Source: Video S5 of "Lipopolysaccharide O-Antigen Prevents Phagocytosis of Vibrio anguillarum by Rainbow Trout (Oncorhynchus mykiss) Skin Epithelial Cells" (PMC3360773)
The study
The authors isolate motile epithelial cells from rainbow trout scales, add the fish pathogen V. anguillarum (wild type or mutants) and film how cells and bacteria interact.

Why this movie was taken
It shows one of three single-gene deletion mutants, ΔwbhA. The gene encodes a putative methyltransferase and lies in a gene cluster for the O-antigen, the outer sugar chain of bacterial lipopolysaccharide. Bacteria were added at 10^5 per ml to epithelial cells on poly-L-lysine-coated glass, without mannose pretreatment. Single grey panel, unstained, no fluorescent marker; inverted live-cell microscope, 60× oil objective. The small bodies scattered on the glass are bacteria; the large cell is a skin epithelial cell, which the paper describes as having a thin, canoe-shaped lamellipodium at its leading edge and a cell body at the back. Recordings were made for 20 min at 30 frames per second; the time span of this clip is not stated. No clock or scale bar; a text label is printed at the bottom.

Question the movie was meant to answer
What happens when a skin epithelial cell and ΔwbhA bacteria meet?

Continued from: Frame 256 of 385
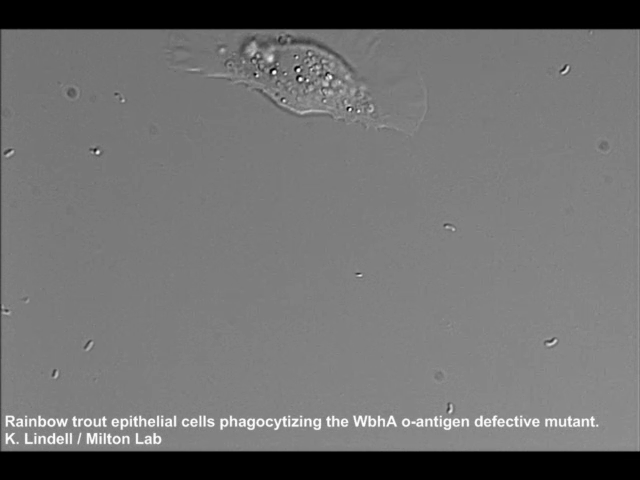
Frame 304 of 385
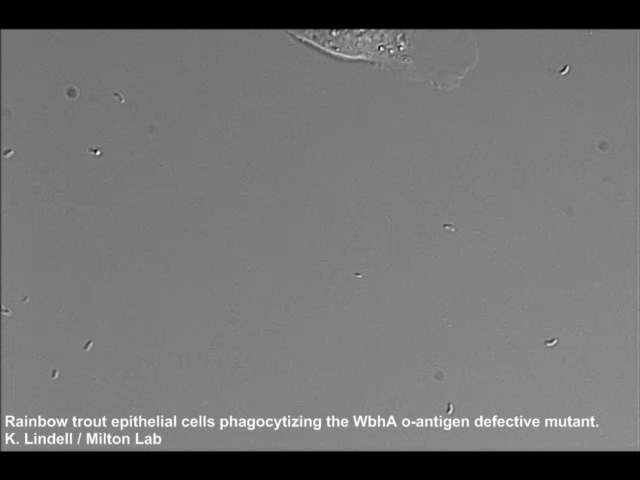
The keratocyte keeps crawling after handling several ΔwbhA bacteria and is leaving the field, so they have not visibly stalled it. Before the bulge leaves, the newly drawn rod closes on the small ring-shaped body beside it until the two cannot be told apart, and a pale, rounded outline briefly surrounds them. That outline is the nearest thing to a vacuole seen so far, but a membrane bleb or an optical halo could look the same, and the group leaves the field before this can be tested.

The taut rear arc advances at a fairly steady pace, and the granules near the flank lobe travel with the body, as expected if protrusion ahead is still matched by contraction and adhesion release behind. A short spike draws out where the rear meets the flank lobe, then disappears, probably a late adhesion letting go. The lobe first keeps a smooth arched rim, then turns scalloped with no bacterium beside it, again pointing to uneven protrusion rather than a response to contact.

The newly uncovered glass carries no rods, which fits retention of the captured bacteria, though detachment into the medium is possible. The rods released earlier remain on the glass, so clearance was incomplete.

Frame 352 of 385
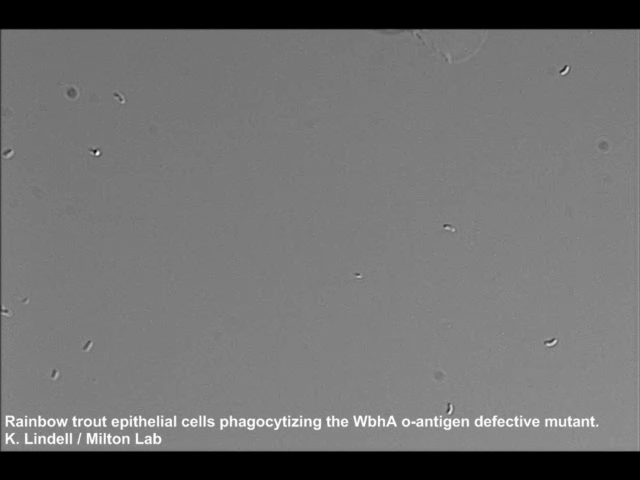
The keratocyte is still crawling as it leaves the field, its motility intact after handling several ΔwbhA bacteria. The taut rear of the body and the trailing edge of the flank lobe move forward by similar amounts, so the lobe is being brought along rather than torn off. Its scalloped edge turns ragged and folded, then regains a smooth, rounded rim, with a ribbed fold left on the side toward the body. No bacterium lies beside it, so uneven actin protrusion and membrane tension again probably suffice to explain the folding.

The rods left on the glass, including those in the cell's wake, keep their positions and angles. None shows swimming or obvious multiplication, and no new rod appears where the cell has just passed. This fits the captured bacteria leaving with the cell, but cannot show whether they are inside vacuoles or killed. The movie therefore supports repeated, incomplete capture by a moving cell, with internalisation probable but not directly resolved.

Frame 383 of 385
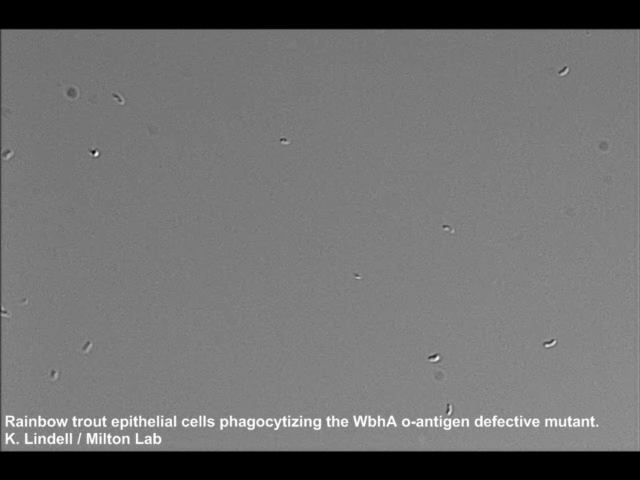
The keratocyte completes its exit, its flank lobe the last part to go. The taut rear of the body leaves first, while the lobe keeps a smooth rim and spreads somewhat away from the body rather than retracting in step with it. Probably actin protrusion there outlasts the body's pull, which qualifies my earlier reading that the lobe was simply brought along. The still broad lobe is then missing from one frame to the next, so recording time was almost certainly skipped and its last retraction was not filmed.

Across the same jump, two sharp rods appear together on the empty glass, well away from the cell's last position. They are most likely ΔwbhA bacteria settling from the medium during the gap, like the earlier arrivals, though release from a cell cannot be excluded. The older rods stay put: capture was incomplete, and intracellular fate remains unknown.

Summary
A fish keratocyte crawls by assembling actin at the front of a thin lamellipodium while its rear contracts and releases adhesions. Most ΔwbhA bacteria stay fixed on the glass, so the moving cell brings about most encounters, although a few rods arrive from the medium (frames 73–88). Times are frame numbers because the clip's real duration is unknown, and recording time is skipped just before frame 381.

The cell contacts its first rod around frame 9, pivots it by frame 15, lets it go outward at frame 28 and probably recovers it under a thin returning margin (frames 40–47). It re-spreads over a paired rod by frame 67, and by frame 98 that rod has merged with the cell body. Between frames 132 and 172 the front tips, covers or draws in more rods; one slips in and out again before it is lost (frames 134–137). Another reaches the bulge by about frame 191 and stays visible beside it past frame 208; a further rod follows by frame 256. Two touched rods are left behind, one by each cell (frames 132–143). The cell has left the field by frame 381. Almost all bacteria in its path have gone, while most outside it remain.

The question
The keratocyte crawls onto ΔwbhA bacteria, turns them, and captures several, probably internalising some, while continuing to move. The movie answers this partly. Capture is best supported where a rod is followed from the rim to the body and then moves with it: frames 63–98, 139–208 and 224–264. The cleared path and sudden losses at the rim are weaker evidence, because in the study's wild-type film (Video S1) rods also vanish at the rim and much of the path ends up clear. In that film, however, one rod stays sharp and fixed while the whole cell passes over it, and another wanders across the sheet and slips free. This fits weaker holding of wild-type bacteria, but one cell per film cannot establish a rate. Internalisation is less certain: no closed vacuole is resolved, and a rod on the cell surface could look the same. Salmon skin keratocytes have been reported to internalise bacteria within hours (PMC12462119). Whether captured bacteria die cannot be seen.

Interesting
1. Some captured rods cross the lamellipodium faster than the body approaches (frames 164–172 and 249–256); the second also outpaces the retracting flank. They may be coupled through the membrane to inward actin flow. Confidence is moderate. Image labelled actin and bacteria together, then inhibit actin assembly or myosin.

2. Captured rods tumble or stand upright before and after reaching the body (frames 143–208), and a pale rounded outline briefly surrounds the last one (frames 258–264). This could mean attachment at one end or a loose vacuole. The movement is clear, but its cause is uncertain. A membrane dye with fluorescent bacteria, plus antibody staining before and after permeabilisation, would separate surface-bound from enclosed rods.

3. Contact is often reversible. The first rod is expelled at the flank before it is probably retaken, a rod at the front slips in and out, and both rods left behind lay at flank regions. Capture may depend on how long membrane holds on, more than on contact site alone. Confidence is low because there are few events. Track many encounters, or place bacteria at chosen sites with optical tweezers, and compare mutant with wild type.

